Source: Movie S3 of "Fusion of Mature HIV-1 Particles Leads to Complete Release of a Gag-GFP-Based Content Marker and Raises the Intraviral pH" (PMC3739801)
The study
The authors label HIV-1-core pseudoviruses with fluorescent markers and follow single particles on coverslips or in living cells, to test whether a fluorescent content marker is a reliable reporter of virus-cell fusion.

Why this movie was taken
It is part of the synchronized-fusion experiments. Particles carry the ASLV-A envelope protein, which needs low pH to fuse, and were taken up by CV-1 cells (African green monkey kidney) expressing its receptor, TVA950, for 40 min at 37°C in 70 mM NH4Cl, a weak base that keeps endosomes near neutral. Green is YFP-Vpr in the virus core, dimmer at acidic pH; red is Gag-iCherry, the content marker, much less sensitive to pH; overlap looks yellow. Single merged panel; the label at top left names the solution. NH4Cl is replaced by HBSS by local perfusion at 60 s, until 180 s, then NH4Cl is returned. Frame interval not stated. Scale bar 14 µm.

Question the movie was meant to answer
How do the green and red signals of individual particles behave over time as the solution is changed, and do all particles behave alike?

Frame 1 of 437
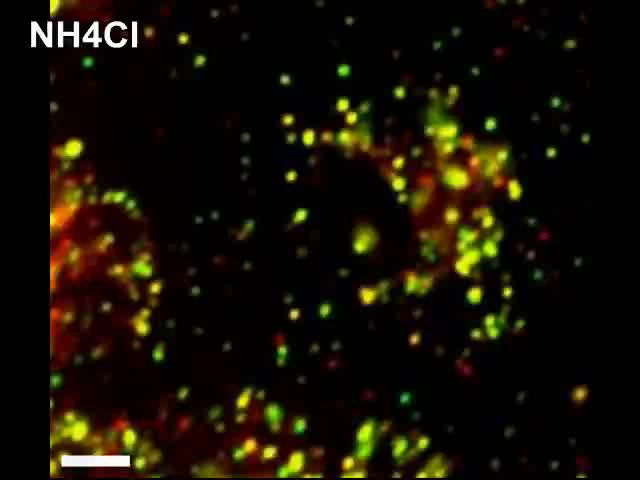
Each pseudovirus has an HIV-1 core tagged with YFP-Vpr, a pool of iCherry as content marker, and ASLV-A envelope protein in its membrane. From other work, binding to TVA950 primes this protein at neutral pH, but acid is needed to complete fusion. Ammonia diffuses into endosomes and soaks up protons, so particles can be internalized and held just short of fusion. Washing it out should let the endosomes acidify together, dimming YFP-Vpr while iCherry stays nearly steady. If a pore then opens, free iCherry can escape into the cytosol, while YFP-Vpr should at first stay with the core and brighten again as the viral interior meets neutral cytosol; in similar experiments it leaves the core only gradually, over minutes (PMC4625717). Loss of iCherry without YFP recovery would point to another fate, such as lysis or degradation.

The cells are now in the arrested state: most bright particles carry both markers, and strong YFP-Vpr fits near-neutral surroundings. Many cluster beside a dark oval, probably the nucleus, as expected for endosomes carried inward; the larger blobs are probably several virions together. Dim, scattered particles may be on the coverslip or thin cell margins. The marker ratio already varies, and some spots show mainly one marker, so incorporation or earlier loss probably differs. Diffuse iCherry-channel haze around the nucleus could be autofluorescence or released marker, so it is not evidence of fusion.

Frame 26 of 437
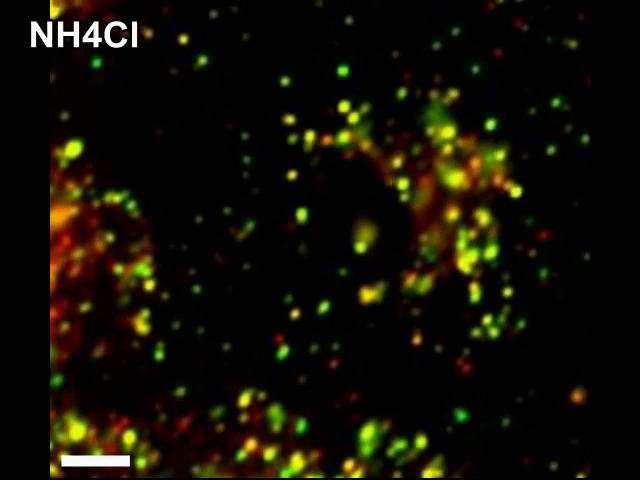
The endosomes remain in the arrested state: under NH4Cl, YFP-Vpr shows no coordinated dimming, and most of the particles that can be followed keep both markers. This fits a near-neutral lumen and gives the baseline against which acidification can be judged. The dim scattered particles look more YFP-rich now, but that is probably video compression rather than loss of iCherry.

Blocking acidification has not stopped traffic. A YFP-dominated particle above the lower cells travels about 11-12 µm in a fairly consistent direction at uneven speed, while most neighbours barely shift. A run this long suggests an endosome carried along microtubules by a motor, although an unattached particle drifting in the medium is not excluded. It already lacked obvious iCherry at the start, so the missing content marker does not report a fusion seen here. Within the perinuclear clusters, particles only rearrange slightly, probably crowded or tethered, and their marker ratios still differ.

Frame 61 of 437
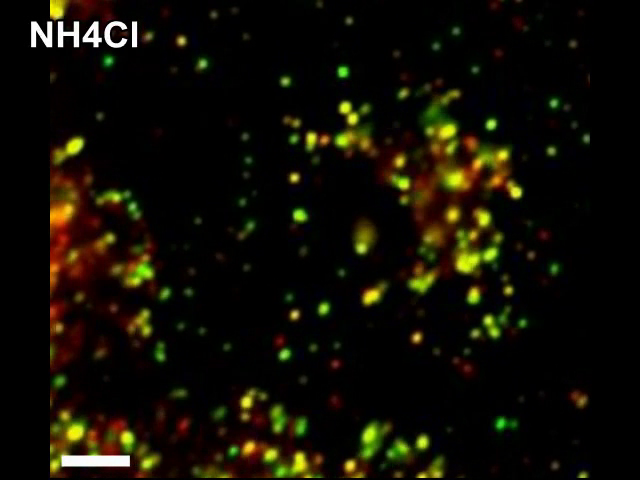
The endosomes are still held near neutral: under NH4Cl, YFP-Vpr shows no shared dimming and most particles that can be followed keep both markers. The baseline is therefore stable before washout.

Traffic continues in bursts. The YFP-dominated particle above the lower cells advances roughly 8 µm more, mostly in the first half of the interval, then nearly stalls. This stop-and-go motion fits motor-driven endosome transport with pauses better than steady drift, though it does not prove it.

Just below the right perinuclear cluster, a two-marker spot resolves into an iCherry-rich particle and a YFP-rich one, which later overlap again. Probably these are two virions, in neighbouring endosomes or one large endosome, rather than one core shedding its content. Such separation can mimic iCherry loss, so fusion should be judged from the marker signals of an isolated particle, not from a change in overlap alone.

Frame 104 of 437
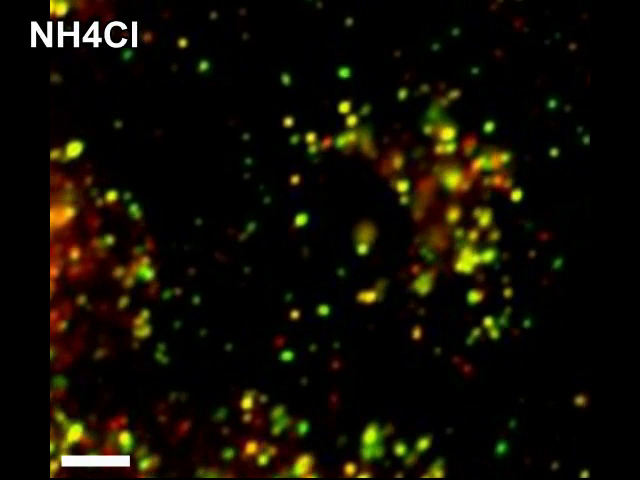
The endosomes are still arrested in NH4Cl. YFP-Vpr stays strong, and most traceable two-marker particles, including isolated ones beside the nucleus, keep both signals. I see no convincing fusion or lysis event before washout, so the iCherry pool is stable while acid is withheld.

Traffic remains selective. A YFP-rich particle near the lower cells leaves a dimmer neighbour behind and travels about 5 µm at a fairly even pace. Assuming the frames are evenly spaced and washout still lies ahead, its average speed is at least about 0.2 µm/s. Motor transport could produce this, but the steadier motion here leaves drift possible.

Most perinuclear particles only jostle. Two faint spots at the upper left of the central cluster come together as one brighter spot, and an iCherry-rich particle becomes more distinct from its YFP-rich neighbour below the cluster. These are probably virions or endosomes changing position, and overlap alone cannot show that membranes merged.

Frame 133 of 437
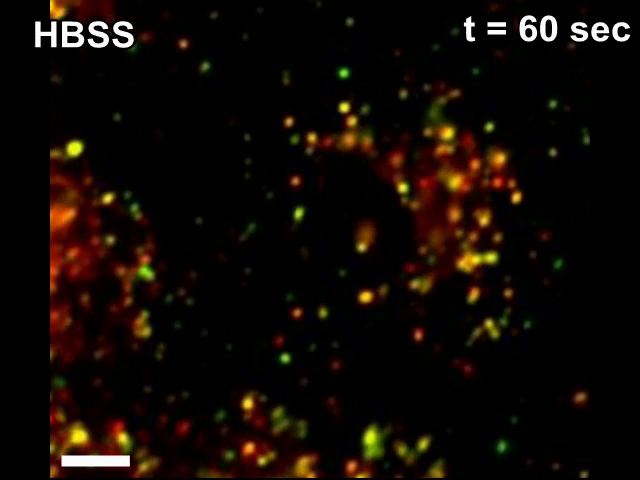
Ammonia washout is now letting the endosomes acidify. Departing NH3 strips buffering from the lumen and leaves protons behind, and the V-ATPase pump can add more. YFP-Vpr dims in many particles at once while iCherry persists, so they become iCherry-dominated: the perinuclear cluster shifts broadly, as do isolated two-marker particles beside the nucleus. Dimming starts a few seconds before the label switches, and roughly half of the cluster's YFP-Vpr signal is gone within about 10-15 s. The steadier baseline argues against bleaching. Because YFP sits in the core, protons have probably crossed the viral membrane too, which can happen without a fusion pore.

Particles differ. Some perinuclear ones fade strongly, whereas several scattered YFP-rich ones barely change, probably because their endosomes acidify later. A very bright two-marker particle beside the left cell also seems to hold, but its YFP-Vpr saturates the display, so a partial loss there would be hidden. I see no convincing iCherry loss or YFP recovery, so acid has arrived but fusion is not yet evident.

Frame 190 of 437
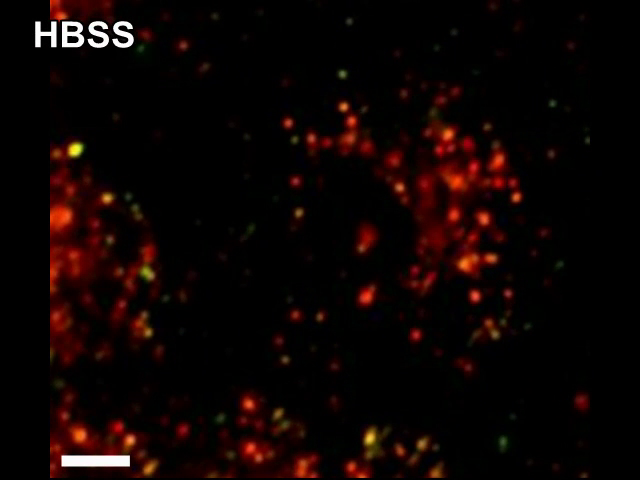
The endosomes continue to acidify, and most viral interiors are now acidic: YFP-Vpr falls steadily across the perinuclear clusters while iCherry holds, leaving the particles iCherry-dominated. Much of the drop comes in the first half of the interval and then slows, as expected when proton pumping nears balance with leak, although YFP's weakening response at low pH would also flatten the curve. Because iCherry stays in place in the iCherry-rich particles, this is quenching rather than content loss or lysis. In YFP-rich particles the iCherry signal dips along with YFP-Vpr, probably through channel overlap or a slight pH effect.

Many scattered YFP-rich particles that I called nearly unchanged have now faded too, so they were probably slower to acidify. The very bright two-marker particle beside the left cell responds as well: its YFP-Vpr spot shrinks and dims while iCherry stays steady. Its centre still looks strong because it is so bright, so it probably holds many virions, at least some of them in acidifying endosomes.

Below the nucleus, a small particle moves up against a brighter one as both dim, possibly two endosomes docking. I see no clear YFP recovery or iCherry release, so acid-triggered fusion is not yet evident.

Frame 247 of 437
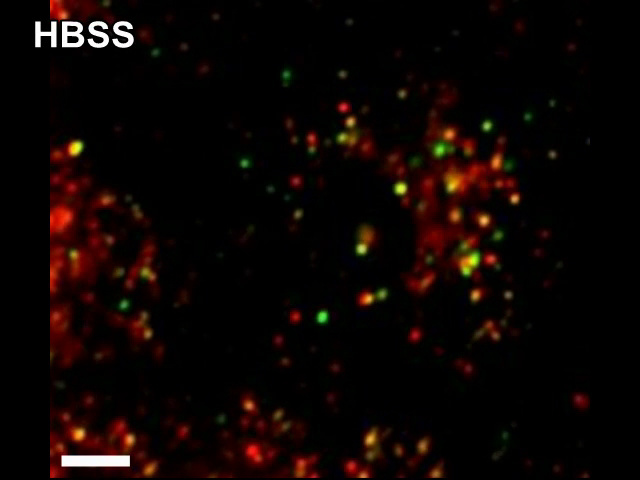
Individual virions now appear to be fusing: YFP-Vpr rebounds sharply in scattered particles while the cells are still in HBSS. A particle at the nuclear edge brightens first, roughly a minute after the switch, and stays bright. Others follow, in the left cell and beside the blob over the nucleus, and then many appear within the perinuclear cluster. Each main jump takes only a few seconds, while onsets are staggered. Neighbours remain iCherry-dominated, so general endosome re-neutralization is unlikely. More probably, acid has triggered ASLV-A Env and pores are letting protons escape from each viral interior into neutral cytosol.

Outcomes differ. In the upper part of the perinuclear cluster, one spot loses about half its iCherry signal as YFP-Vpr climbs, consistent with iCherry leaving through a pore while the core remains. A faint spot below the nucleus turns strongly YFP-dominated, but its iCherry signal shows no step down and it was YFP-rich before washout, so release is not shown there. The nuclear-edge particle regains YFP and clearly keeps iCherry, perhaps because of a restrictive pore, incompletely cleaved Gag-iCherry, which is known from similar preparations (PMC4625717), or unfused virions in the same spot. Within the crowded clusters, overlap leaves marker release uncertain. The very bright particle by the left cell keeps losing YFP-Vpr slowly and shows no rebound.

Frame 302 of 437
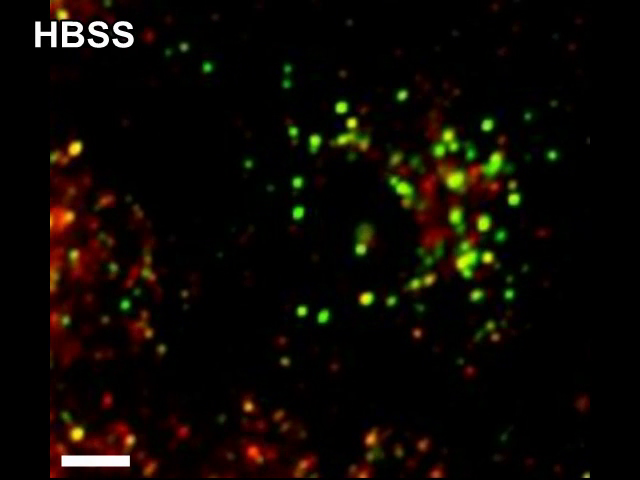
Fusion has spread through most virions in the central cell. YFP-Vpr recovers in one particle after another around the nucleus and across the perinuclear cluster, still in HBSS. Adjacent particles switch at different times, which argues for separate pores rather than whole-cell neutralization; the stagger probably reflects when each ASLV-A Env set assembles a working pore.

Content release varies too. Left of the nucleus, one iCherry-rich particle stays quenched until late, then shows both markers, then mainly YFP-Vpr. This order suggests a small pore that lets protons out first and widens enough for iCherry a few seconds later. Nearby particles appear to switch in one step, probably with faster-growing pores. A spot at the cluster's edge and another below the nucleus regain YFP yet keep clear iCherry, so iCherry loss alone would undercount fusion.

A smaller isolated particle below the nucleus recovers only about half its YFP-Vpr late in the interval and keeps its iCherry, perhaps because only some of its virions fused or its pore stays restrictive. Most spots in the left and lower cells remain iCherry-dominated, perhaps through low TVA950 or later fusion.

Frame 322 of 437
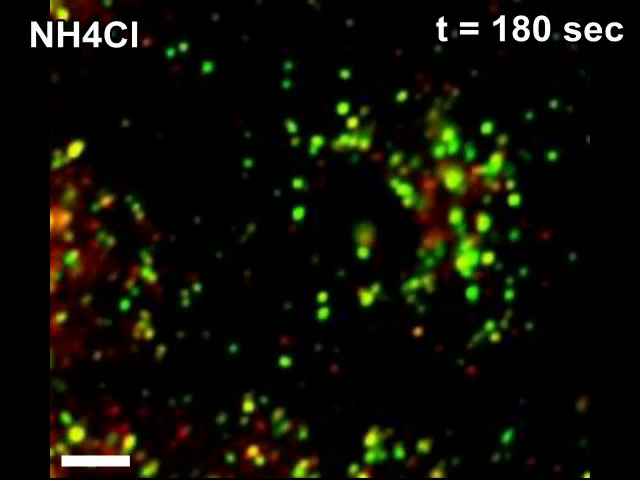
Returning NH4Cl re-neutralizes the acidic endosomes and separates unfused virions from those that had already fused. Ammonia enters and takes up protons, so quenched YFP-Vpr brightens almost together across the left and lower cells, starting around the label change and still rising a few frames later. Many recovering spots keep iCherry, as expected for intact virions whose interior follows endosomal pH. The very bright particle by the left cell regains its YFP-Vpr too. YFP recovery from here on therefore no longer identifies fusion. Most bright particles around the central nucleus change little, consistent with cores already exposed to neutral cytosol, but a minority there were still quenched and brighten now.

About 10 s before the switch, a two-marker particle below the perinuclear cluster, which had already regained part of its YFP-Vpr, brightens fully and loses most of its iCherry within a few seconds, probably a late fusion or late pore widening. A YFP-rich particle below the nucleus also moves about 4 µm toward a neighbour, so recovered particles can still be mobile.

The iCherry-dominated particle below the nucleus gains YFP-Vpr as ammonia returns, so it was at least partly acid-quenched rather than autofluorescent. Some of the diffuse haze also gains YFP-Vpr; autofluorescence remains possible for what stays iCherry-only.

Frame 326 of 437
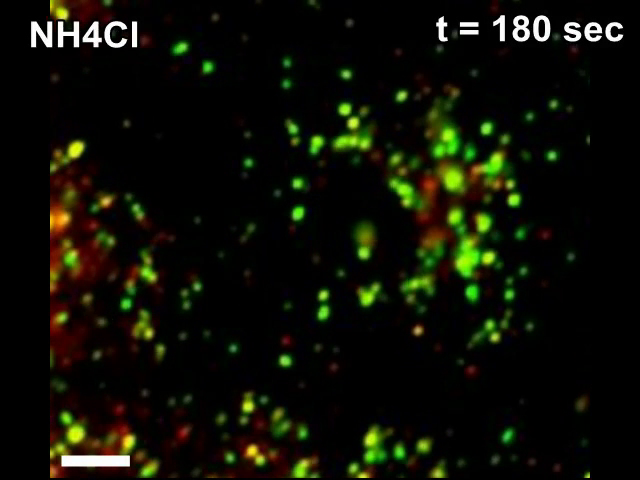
The recovered signals are close to settled over this short step: with NH4Cl back, YFP-Vpr still creeps up slightly, mostly in the lower cells, and I see no new iCherry loss from a traceable particle. Fused virions around the central nucleus stay YFP-dominated, while many spots in the left and lower cells keep both markers, as expected if ammonia is holding endosomes near neutral. The iCherry-rich spot below the nucleus also continues to gain YFP-Vpr, which fits acid quenching being reversed rather than a lack of YFP-Vpr or autofluorescence.

Outside the central cell, two YFP-rich particles close a gap of roughly 2-3 µm and become one elongated spot. Their endosomes probably met or passed within the resolution limit; this does not show membrane fusion.

The file repeats each camera image for three or four frames, so this interval holds only one new image. All the motion belongs to that one step, about 2 s if the 60 s and 180 s labels mark real time.

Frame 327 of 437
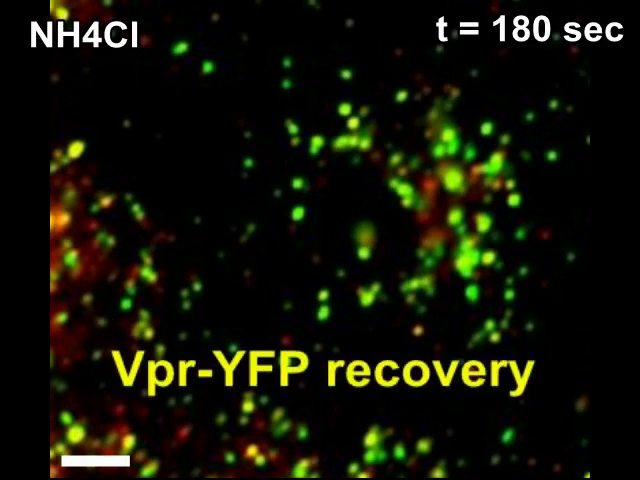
The virions and endosomes do not visibly change here, because this frame repeats the previous camera image with a caption added. Every particle keeps its position and marker balance, so the stillness says nothing about whether transport or fusion has stopped.

The authors' added caption, "Vpr-YFP recovery", names the response to restored NH4Cl, but the YFP-Vpr signal now on view probably has two origins. In the left and lower cells, many virions brightened together and still hold iCherry, as expected if ammonia neutralized their endosomes and, through the intact viral membrane, their interiors. Around the central nucleus, many virions had already recovered one by one in HBSS, most likely through fusion pores. A single image cannot separate these routes; the timing of each particle's recovery can, with iCherry loss as supporting but incomplete evidence.

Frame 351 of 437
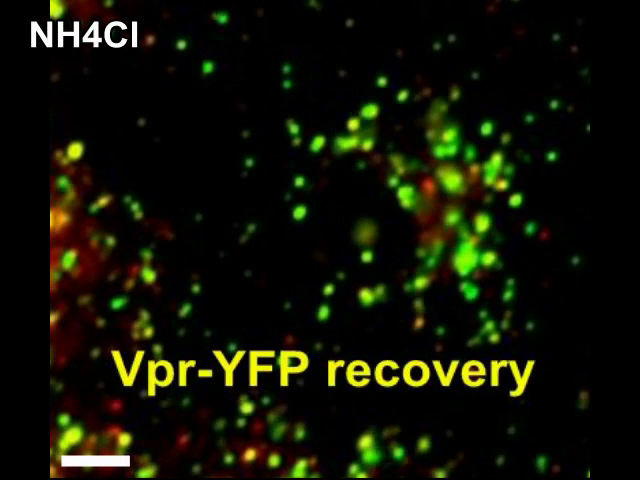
The YFP-Vpr-bearing particles keep moving while their recovered signal holds: with NH4Cl present, I see only a slight further rise, no renewed quenching and no clear new iCherry loss. Stable YFP-Vpr fits near-neutral surroundings, whether an endosome buffered by ammonia or cytosol reached by fusion. The left and lower cells still contain many two-marker spots.

A YFP-rich particle above the central nucleus moves about 5 µm past an iCherry-retaining neighbour, quickest near the end. It could be a released core or a core still tied to an endosome; motion alone does not say which. Outside the central cell, the elongated spot appears to split, with one particle staying and another, YFP-rich, moving roughly 10 µm away, so those two probably passed or paused together rather than merged.

This motion begins while the label still reads 180 s, so "180 s" marks the solution switch rather than a running clock.

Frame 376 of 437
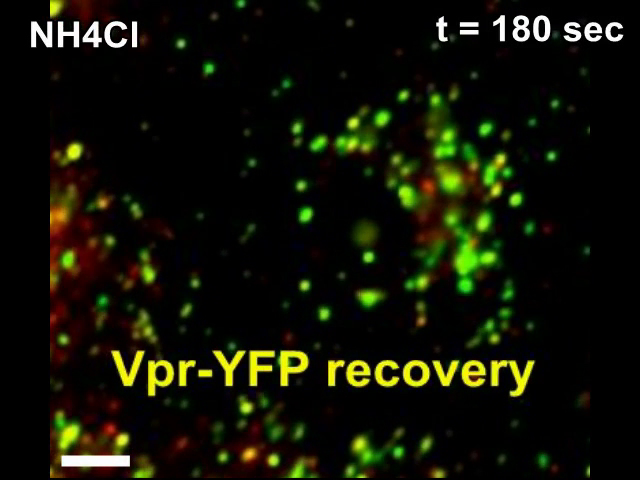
The YFP-Vpr signal stays settled in NH4Cl while trafficking continues. I see no further shared brightening, renewed quenching or lasting iCherry loss, so ammonia is probably still holding the intact endosomes near neutral.

A YFP-rich particle above the nucleus runs about 11 µm, over most of the interval, toward the top of the perinuclear cluster. Its signal overlaps a nearly stationary neighbour's midway, then separates. The two passed each other without merging, and the directed path suggests motor transport. A YFP-rich core could still be attached to the endosome it fused with, but motion alone cannot show that.

Below and left of the nucleus, a two-marker particle sits still, jumps about 5 µm, then stops. During the jump iCherry briefly appears beside YFP-Vpr, then they realign. Probably the two channels were recorded at slightly different moments, so this is not content release. Two neighbouring spots below the nucleus also become unresolved, which again does not demonstrate fusion.

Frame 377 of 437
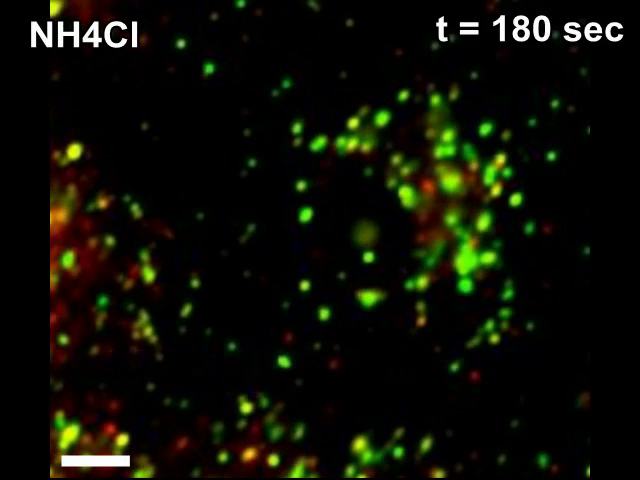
The virions and endosomes do not visibly change, because this frame repeats the previous camera image without the caption: YFP-Vpr remains recovered in NH4Cl, with no new sign of quenching or iCherry loss, and nothing can be said about whether transport or fusion has ended.

The authors' caption has gone, uncovering particles between the central nucleus and the lower cells. A bright YFP-rich particle there was already bright just after NH4Cl returned, before the lettering covered it, so it is not a fresh recovery or fusion. Nearby, a few dim iCherry-dominated spots show little YFP-Vpr even with ammonia present, and the clearest of them also showed little before washout. Acid quenching is therefore an unlikely explanation for them. They probably carry little YFP-Vpr or are autofluorescent.

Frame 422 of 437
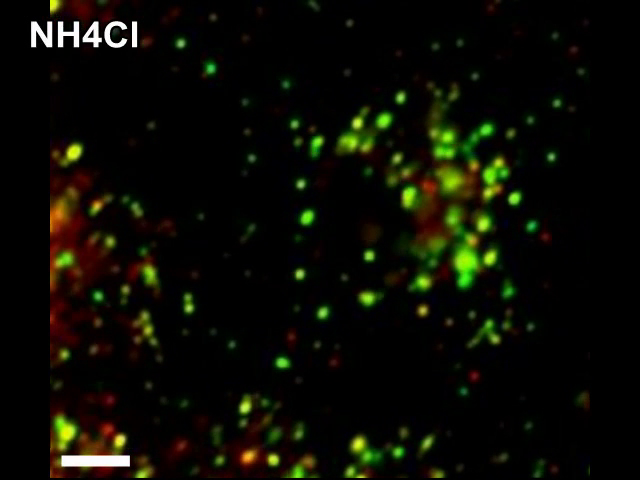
Ammonia still holds most particles near neutral: apart from a slow fade of YFP-Vpr by roughly a tenth, in fused and unfused regions alike and so probably bleaching or focus drift, there is no shared dimming, and particles rearrange without a new wave of fusion or iCherry loss.

The exception is the broad two-marker spot over the nucleus, which comes apart. It keeps both markers for more than half the interval; then its blurred YFP-Vpr part slides off sideways toward the perinuclear cluster, fading as it goes, and ends about 7 µm away, leaving a faint iCherry-only part behind. This differs from fusion, where iCherry leaves and YFP-Vpr stays. The continuous shift indicates that a YFP-bearing virion or group moved out of an overlapping iCherry object, both probably lying out of focus above the nucleus, rather than lysis or re-acidification.

Below the nucleus, the wedge-shaped spot becomes rounder, probably as a partner leaves. Below the cluster, two iCherry-retaining spots briefly crowd together, after which one stays and a dimmer one lies nearly 6 µm away, suggesting a passing encounter rather than merger.

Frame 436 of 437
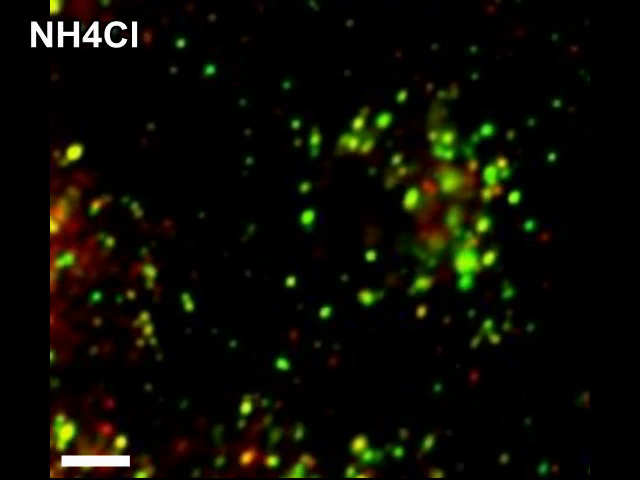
Ammonia still holds the particles near neutral at the end of the movie: YFP-Vpr shows no sudden shared dimming beyond its slow fade, and no traceable particle newly loses iCherry. The spot over the nucleus stays faint and mainly iCherry, as expected now that its YFP-bearing part has moved away toward the perinuclear cluster.

Only small movements continue. Left of the nucleus, a dim YFP-rich particle travels roughly 3 µm to a brighter one and becomes hard to resolve beside it, probably an encounter rather than membrane fusion. A two-marker particle nearby steps about 2 µm early, then stalls, while most perinuclear neighbours only jostle. Such short, uneven steps suit tethered endosomes or brief motor runs.

Across the movie, acid quenched YFP-Vpr broadly, whereas recovery in HBSS was staggered and iCherry loss varied. Restored NH4Cl brightened many remaining particles together. The particles therefore do not behave alike: YFP recovery before NH4Cl returns is the stronger sign of fusion, and iCherry retention does not exclude it.

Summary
ASLV-A pseudoviruses inside endosomes are held short of fusion by NH4Cl, which keeps the lumen near neutral. Until about 60 s, YFP-Vpr stayed bright and most traceable particles kept both markers. Around the switch to HBSS, ammonia left and the endosomes acidified. Protons reached the viral interior, so YFP-Vpr dimmed broadly while iCherry stayed. Assuming even spacing between the 60 and 180 s labels, about half the central YFP-Vpr signal was gone within 10-15 s and the fall levelled off at roughly 95-100 s.

From about 115 s until 180 s, YFP-Vpr rebounded abruptly in one particle after another, mostly in the central cell, while neighbours stayed quenched. The likely cause is acid-triggered fusion: a pore lets the viral interior meet neutral cytosol. The timing suits other work, in which nearly 90% of synchronized ASLV fusion came within 150 s of NH4Cl removal (PMC4625717). Some of these particles lost iCherry and became YFP-dominated, but many kept it. At 180 s, returning NH4Cl brightened many remaining particles almost together, chiefly in the left and lower cells, consistent with neutralization of intact virions. Signals then held, apart from a slow fade, while some particles kept moving.

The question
The movie answers clearly that particles do not behave alike, but only partly why. Before washout both signals are mostly stable (frames 1–104). In HBSS, YFP-Vpr falls broadly with little iCherry loss (133–190). YFP-Vpr then recovers at scattered times, with iCherry lost, lost after a delay, or visibly retained (247–302). NH4Cl then restores YFP-Vpr nearly synchronously in many two-marker particles (322). Even a very bright particle that seemed unresponsive dimmed in HBSS and recovered in NH4Cl; only iCherry-dominated spots with little YFP-Vpr from the start barely respond.

Staggered recovery in HBSS therefore suggests fusion, whereas recovery in NH4Cl does not identify it. Of 29 traceable particles that recovered sharply in HBSS, about six ended with less than half of their pre-washout iCherry signal and about eleven kept four-fifths or more, so iCherry loss alone would miss many. Crowding, unresolved virions, channel overlap and display saturation make these counts approximate, and no fusion-blocked control is shown in this movie, so how faithfully iCherry reports fusion remains open.

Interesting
1. One particle left of the nucleus regained YFP-Vpr a few seconds before losing iCherry (by frame 302). Another, below the perinuclear cluster, regained part of its YFP-Vpr about 40 s before it brightened fully and lost iCherry. Others seemed to switch in one step. Pores may pass protons first and enlarge at different rates, although two virions in one spot could mimic the slower case. Confidence is moderate for the order and low for the mechanism. Separate-channel traces of isolated virions, with content markers of different sizes, would test it; maturation-blocked virions would test whether uncleaved Gag retains iCherry.

2. Most recovery before NH4Cl returned was in the central cell: about 23 of 40 traceable particles there, against roughly 4 of 22 in the left cell and 2 of 12 in the lower cells, which mostly recovered only afterwards. Receptor level, endosome type or acidification could set fusion competence. The contrast is fairly clear, but only a few partly visible cells are compared. Measuring TVA950, endosomal pH and Rab markers in each cell would test this.

3. A YFP-rich particle travelled about 11 µm after NH4Cl returned (frames 351–376). If it had fused, its core may remain tethered to a moving endosome. Confidence is low because its history is uncertain. Tracking it with an endosome-membrane marker, with and without nocodazole, would test this.

